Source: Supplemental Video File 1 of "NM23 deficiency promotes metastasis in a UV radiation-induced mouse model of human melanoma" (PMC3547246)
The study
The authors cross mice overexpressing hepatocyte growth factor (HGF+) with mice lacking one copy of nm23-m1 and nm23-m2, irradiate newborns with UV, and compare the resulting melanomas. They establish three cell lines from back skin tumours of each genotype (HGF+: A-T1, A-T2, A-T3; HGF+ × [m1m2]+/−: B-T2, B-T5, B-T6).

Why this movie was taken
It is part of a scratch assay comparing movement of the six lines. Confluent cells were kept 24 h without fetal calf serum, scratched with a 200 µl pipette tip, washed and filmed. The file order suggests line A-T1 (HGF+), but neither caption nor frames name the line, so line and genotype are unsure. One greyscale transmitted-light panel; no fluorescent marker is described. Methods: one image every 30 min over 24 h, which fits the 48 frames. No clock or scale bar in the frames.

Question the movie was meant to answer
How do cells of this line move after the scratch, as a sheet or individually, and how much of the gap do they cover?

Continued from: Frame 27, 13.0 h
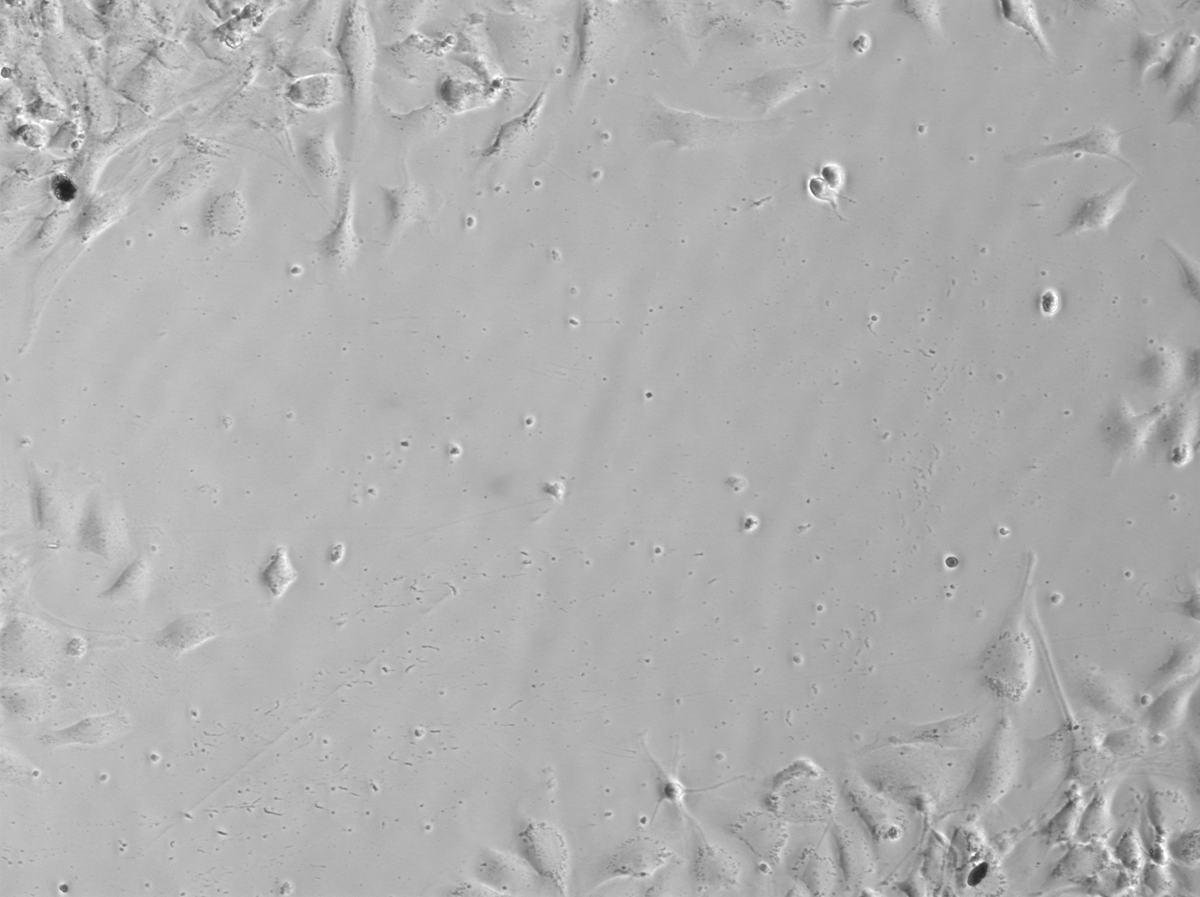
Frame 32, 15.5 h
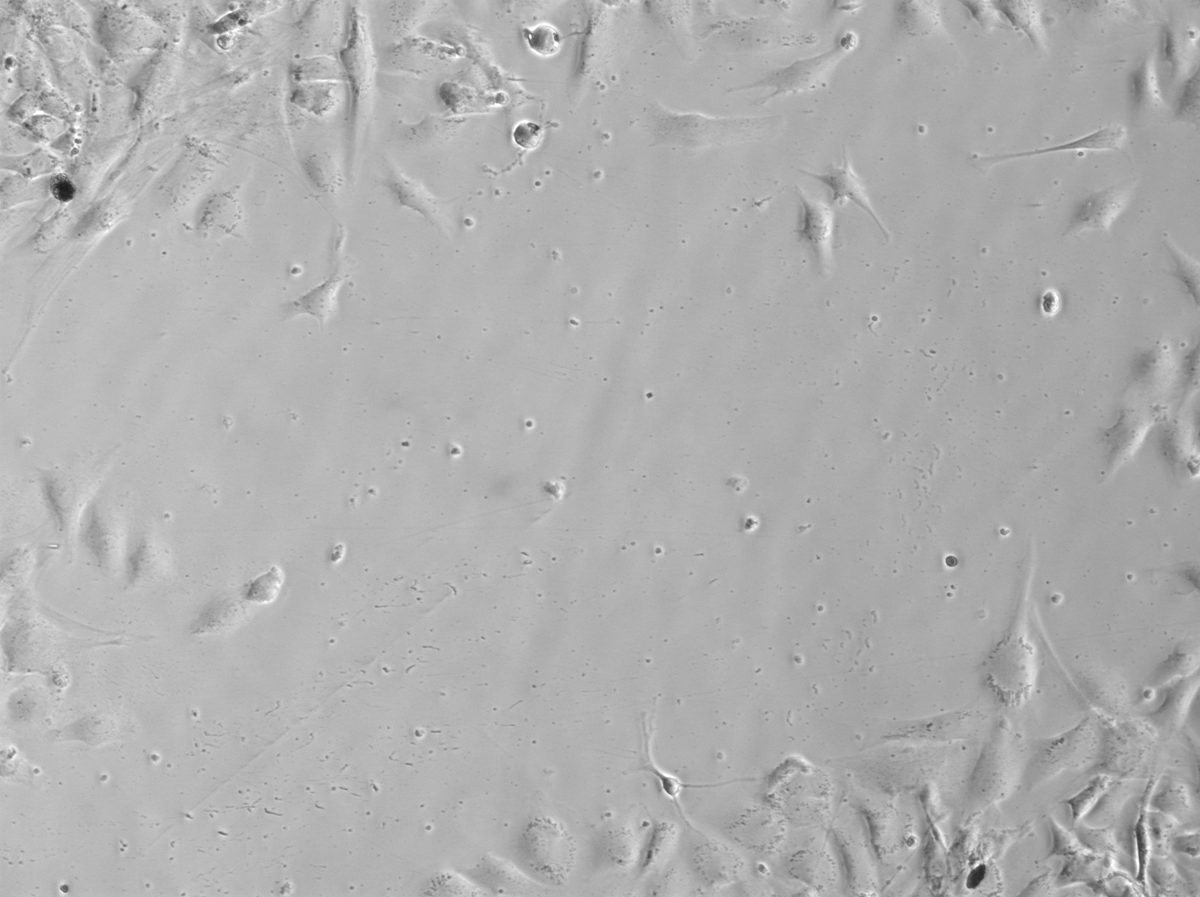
Division is now a regular part of this system. The disc-shaped cell's paired daughters re-spread from 13.5 h into two polarised cells, confirming mitosis. Three more cells at the lower edge round up and are replaced by adjacent pairs, at 13.5–14.0 h, 14.0–14.5 h and 14.5–15.0 h. A cell at the upper margin of the field does the same at 13.5–14.0 h, and its daughters flatten by 14.5 h along the same track as the mother's process. Two cells at the upper edge are round by 15.5 h, one with fibres left on the substrate, and are probably entering mitosis. The cells either escaped the starvation block or resumed cycling after it, so new daughters may add to coverage.

Migration remains individual. The upper-edge granular cell advances with a fan-shaped front and a thinning tail. The cell heading for the kite-shaped cell reaches it with its thin front at about 13.5–14.0 h and stays in contact. The kite-shaped cell then loses its corners, becomes oval and shifts slightly toward its visitor, probably tugged through a weak adhesion, its first clear change. The lower-edge leader is still stalled, and the gap remains mostly open.

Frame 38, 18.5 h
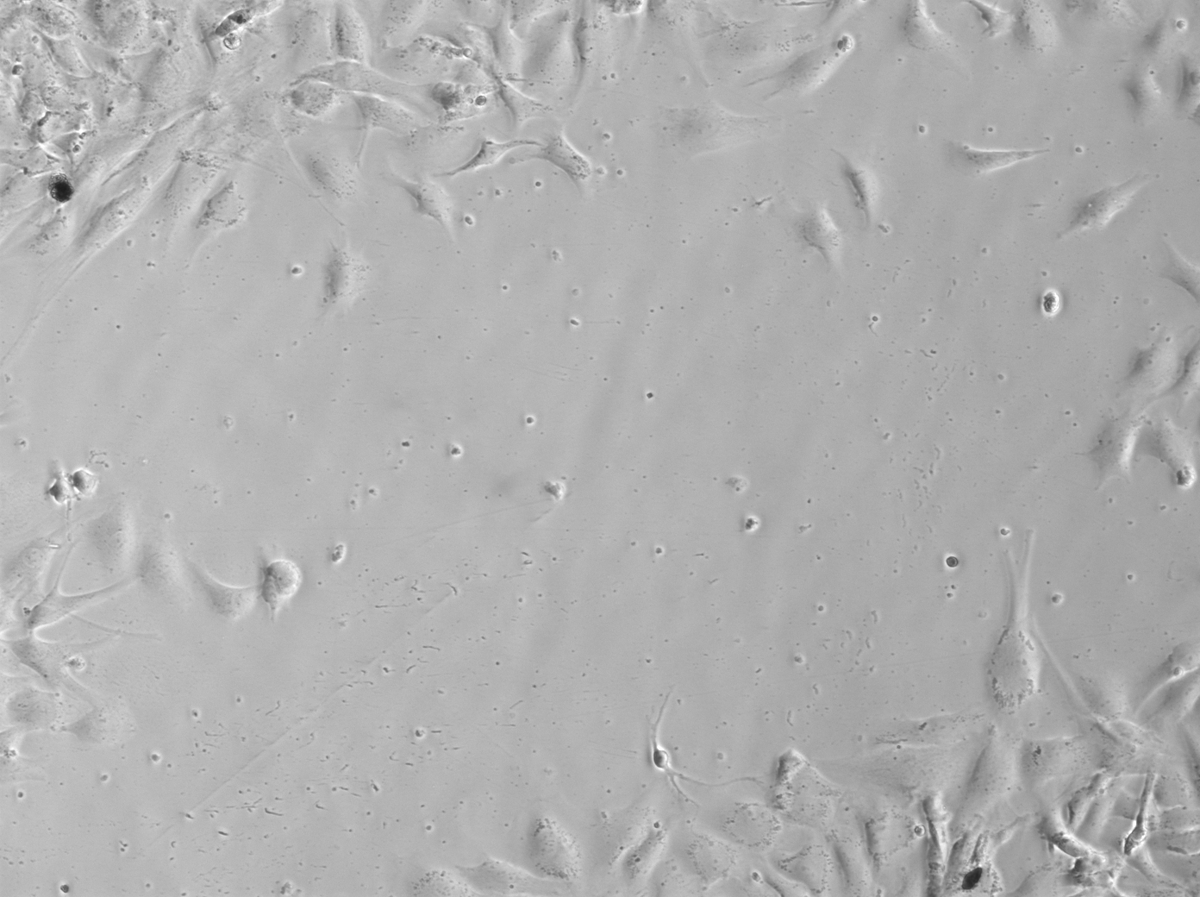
Division now shapes this system as strongly as crawling, and it interrupts migration. The two rounded upper-edge cells become pairs by 16.0 h and spread into polarised daughters by 17.0 h, confirming mitosis. A long spindle cell nearby and a broad cell among those that came in near the kite-shaped cell also contract, are pairs by 17.0 h and re-spread. Another of that side group stays flat until 17.5 h, contracts by 18.0 h and is two bodies by 18.5 h, still tethered by thin fibres. In other cells, mitotic entry disassembles focal adhesions and leaves retraction fibres (PMC9106588), which would suspend traction; remaining fibres can guide re-spreading.

The kite-shaped cell's visitor divides as well: it is a sphere at 17.0 h and two joined bodies at 17.5 h. One daughter is flat and angular by 18.5 h, while the other stays pressed against the kite-shaped cell, which itself becomes a round, granular ball and shifts back toward the open gap.

Quiescent cells restart cycling at very different paces (PMC5567331), so the spread of division times alone does not show how deeply these cells had arrested; the division by 4.5 h suggests some never did.

Migration gains little: the upper-edge granular cell loses its fan and tail and settles slightly back. The lower-edge leader stays stalled, although it puts out a second slender process beside the first by 17.0 h.

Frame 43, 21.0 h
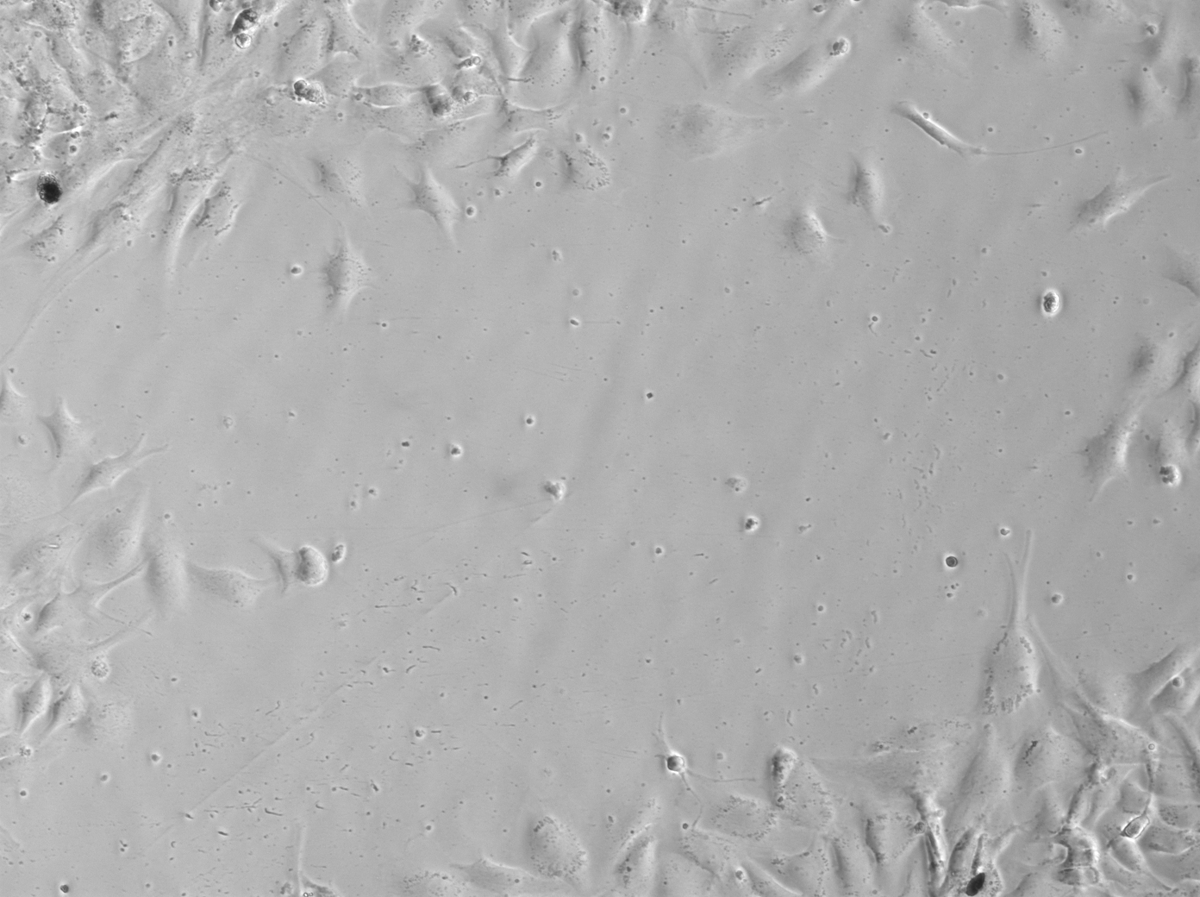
Division keeps adding cells while the open area shrinks only slowly. In the group that came in from the side, the tethered pair has re-spread into two elongated cells by 19.0 h, which then separate and point along different axes, confirming mitosis and quick recovery of adhesion and polarity. Deeper in that group, another cell appears as a rounded pair by 19.5 h and as two spread, elongated cells by 21.0 h. At the upper edge an elongated cell is also a rounded pair at 19.5 h and spreading by 20.0 h. Its granular neighbour contracts at the same moment into a blebbed, compact lump that does not re-spread, probably damaged or dying.

The kite-shaped cell, now a ball, behaves differently from these mitotic cells. It stays round throughout and edges farther into the gap, while the visitor's second daughter flattens directly behind it. Such long rounding without daughters argues against a simple division; poor adhesion is likelier, and the spreading daughter may be pushing it along.

Migration still runs in individual directions: a spindle cell near the upper edge crawls toward that margin, drawing out a long tail, probably because its rear adhesions release slowly. An upper-edge cell sends a slender process into the gap, but the lower-edge leader remains stalled. The radiating cell contracts further, with shorter processes. The gap remains mostly open.

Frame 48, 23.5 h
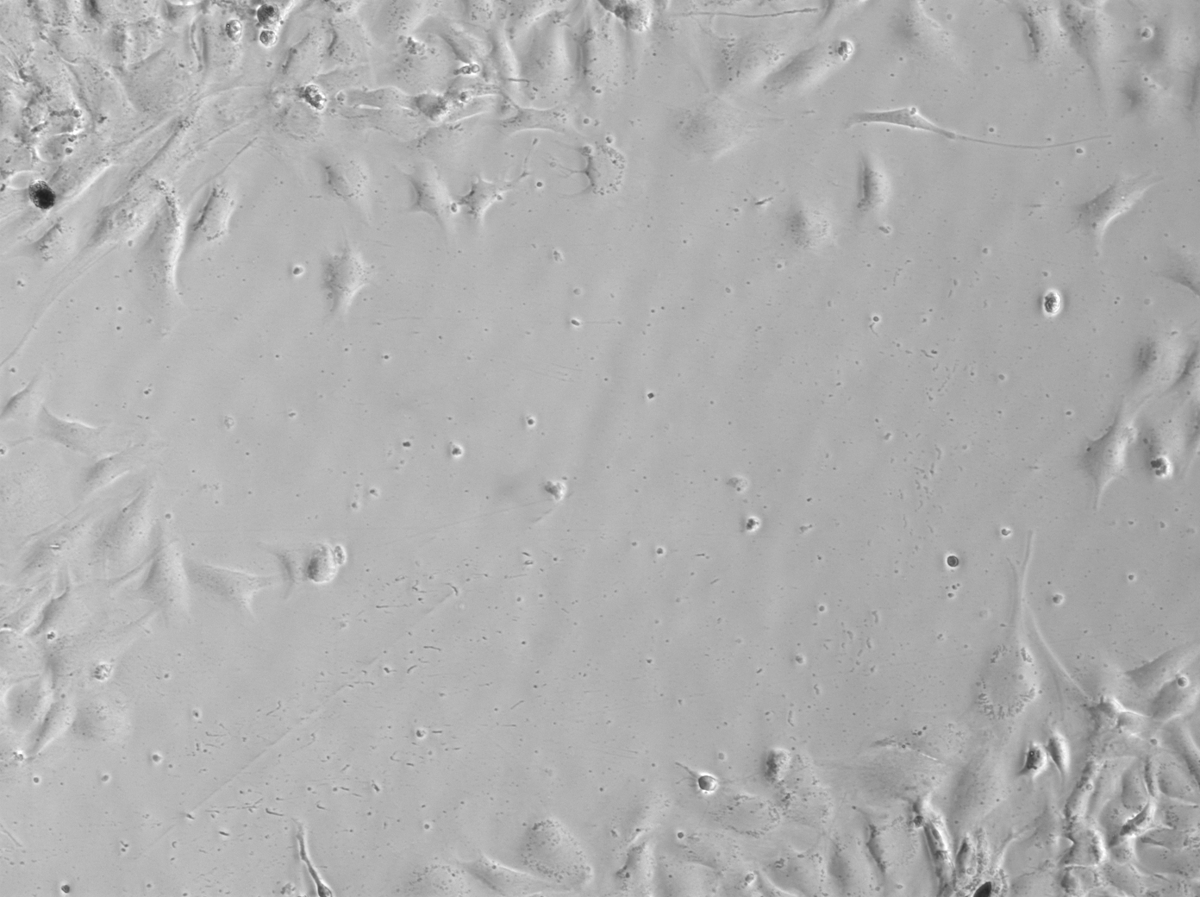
The melanoma cells end the filmed day still dividing and crawling singly, with the gap mostly open. Behind the stalled lower-edge leader, one cell contracts and is a pair by 23.0 h; the two bodies separate and begin to elongate by 23.5 h, fitting mitosis. A neighbour at the base of the adjacent slender process is a sphere at 22.5 h, two bodies at 23.0 h and flattening at 23.5 h, so it divides too.

The former kite-shaped cell still produces no daughters, never spreads and becomes irregular and granular, so damage or lost adhesion now seems likelier than delayed mitosis. The radiating cell loses most of its processes and shifts along the margin, trailing one tail.

The tailed spindle cell extends a new front but keeps its long tail, consistent with slow rear release. A small upper-edge cell moves toward its neighbour and sprouts several processes, while the upper-edge cell with the slender process brings its body forward behind it.

Overall, this line moves individually. Cells occupy about 15% of the field at the start and between a third and two fifths at the end, so a little over a quarter of the initial opening has been covered, with divisions and cells entering from outside included. Protrusion is common, but sustained, directed traction is rare; without a named comparison line, NM23's role cannot be judged.

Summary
Mouse melanoma cells bordering a scratch protrude, grip the substrate and pull their bodies forward one by one; known actin, adhesion and myosin machinery probably drives this, though no molecules are visible. Thin lamellae extend first (0.5–2.0 h). By 3.5 h some bodies follow, led by a granular cell at the lower edge with a spindle cell behind it. Single cells turn, detach and pass one another (3.5–7.5 h), indicating weak contacts and independent polarity. Progress is intermittent: the lower-edge leader slows by 7.5 h, then stalls by 10.5 h and keeps its long process to the end, while an upper-edge granular cell crawls out at about 11–15.5 h and later settles back. Divisions run alongside: one cell divides clearly at 4.0–5.0 h, two more probably do so at 2.5–3.0 h and 8.5–9.0 h, and from 11.5 h divisions are frequent. Cells round up, become pairs and mostly re-spread as polarised daughters, so mitosis continues after the 24 h starvation and repeatedly interrupts crawling. More cells enter from the sides. At 23.5 h most of the gap is open.

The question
The movie answers partly. The mode of movement is fairly clear: cells move singly, occasionally in short files, and no continuous sheet advances. The frames at 3.5–5.0 h show separate leaders and a detaching cell, 7.5 h shows solitary cells passing, and 13.0–15.5 h shows the upper-edge granular cell crawling alone. Coverage is modest: cells occupy about 15% of the field at 0.0 h and 35–40% at 23.5 h, so roughly a quarter to 30% of the initial opening is covered. The rise is a little faster in the first half, and the centre stays empty. There is no scale bar, and division and cells entering from outside the field add to the figure. Another unnamed film of the same set nearly closes a similar gap in the same number of frames, with many scattered and rounded cells, so the low coverage here is not common to all lines. The line is not named in either film, so NM23's effect cannot be judged.

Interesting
1. Many cells divide after 24 h without serum; at least 15 yield paired bodies, most of which re-spread. The division at 4.0–5.0 h probably involves a cell already past G1 when filming began, so starvation had not arrested every cell. HGF overexpression, if retained in culture, might sustain cycling through its receptor MET, an autocrine loop known from this mouse model (PMC5578037). Whether serum returned after the scratch is not stated, and the cause is a guess. Test: EdU labelling with MET or mitotic inhibitors, then remeasure coverage.

2. The lower-edge leader keeps a long process from 10.5 to 23.5 h, and adds a second by 17.0 h, while its body hardly advances. Protrusion may be uncoupled from traction, by weak front adhesion, a persistent rear anchor or low contractility. The stall is clear, the mechanism is not. Test: traction force microscopy with paxillin and myosin reporters, or cutting the rear by laser.

3. The kite-shaped cell is static until a visitor touches it near 14.0 h, then rounds and shifts toward it. The visitor divides at 17.0–17.5 h; the former kite-shaped cell stays a ball without daughters and moves out into the gap ahead of a spreading daughter. Contact might tug or push it loose, or signal to it. Confidence is low: there is one case, and this cell was perhaps poorly adherent or damaged from the start. Test: track many encounters with differently labelled cells and a viability dye.

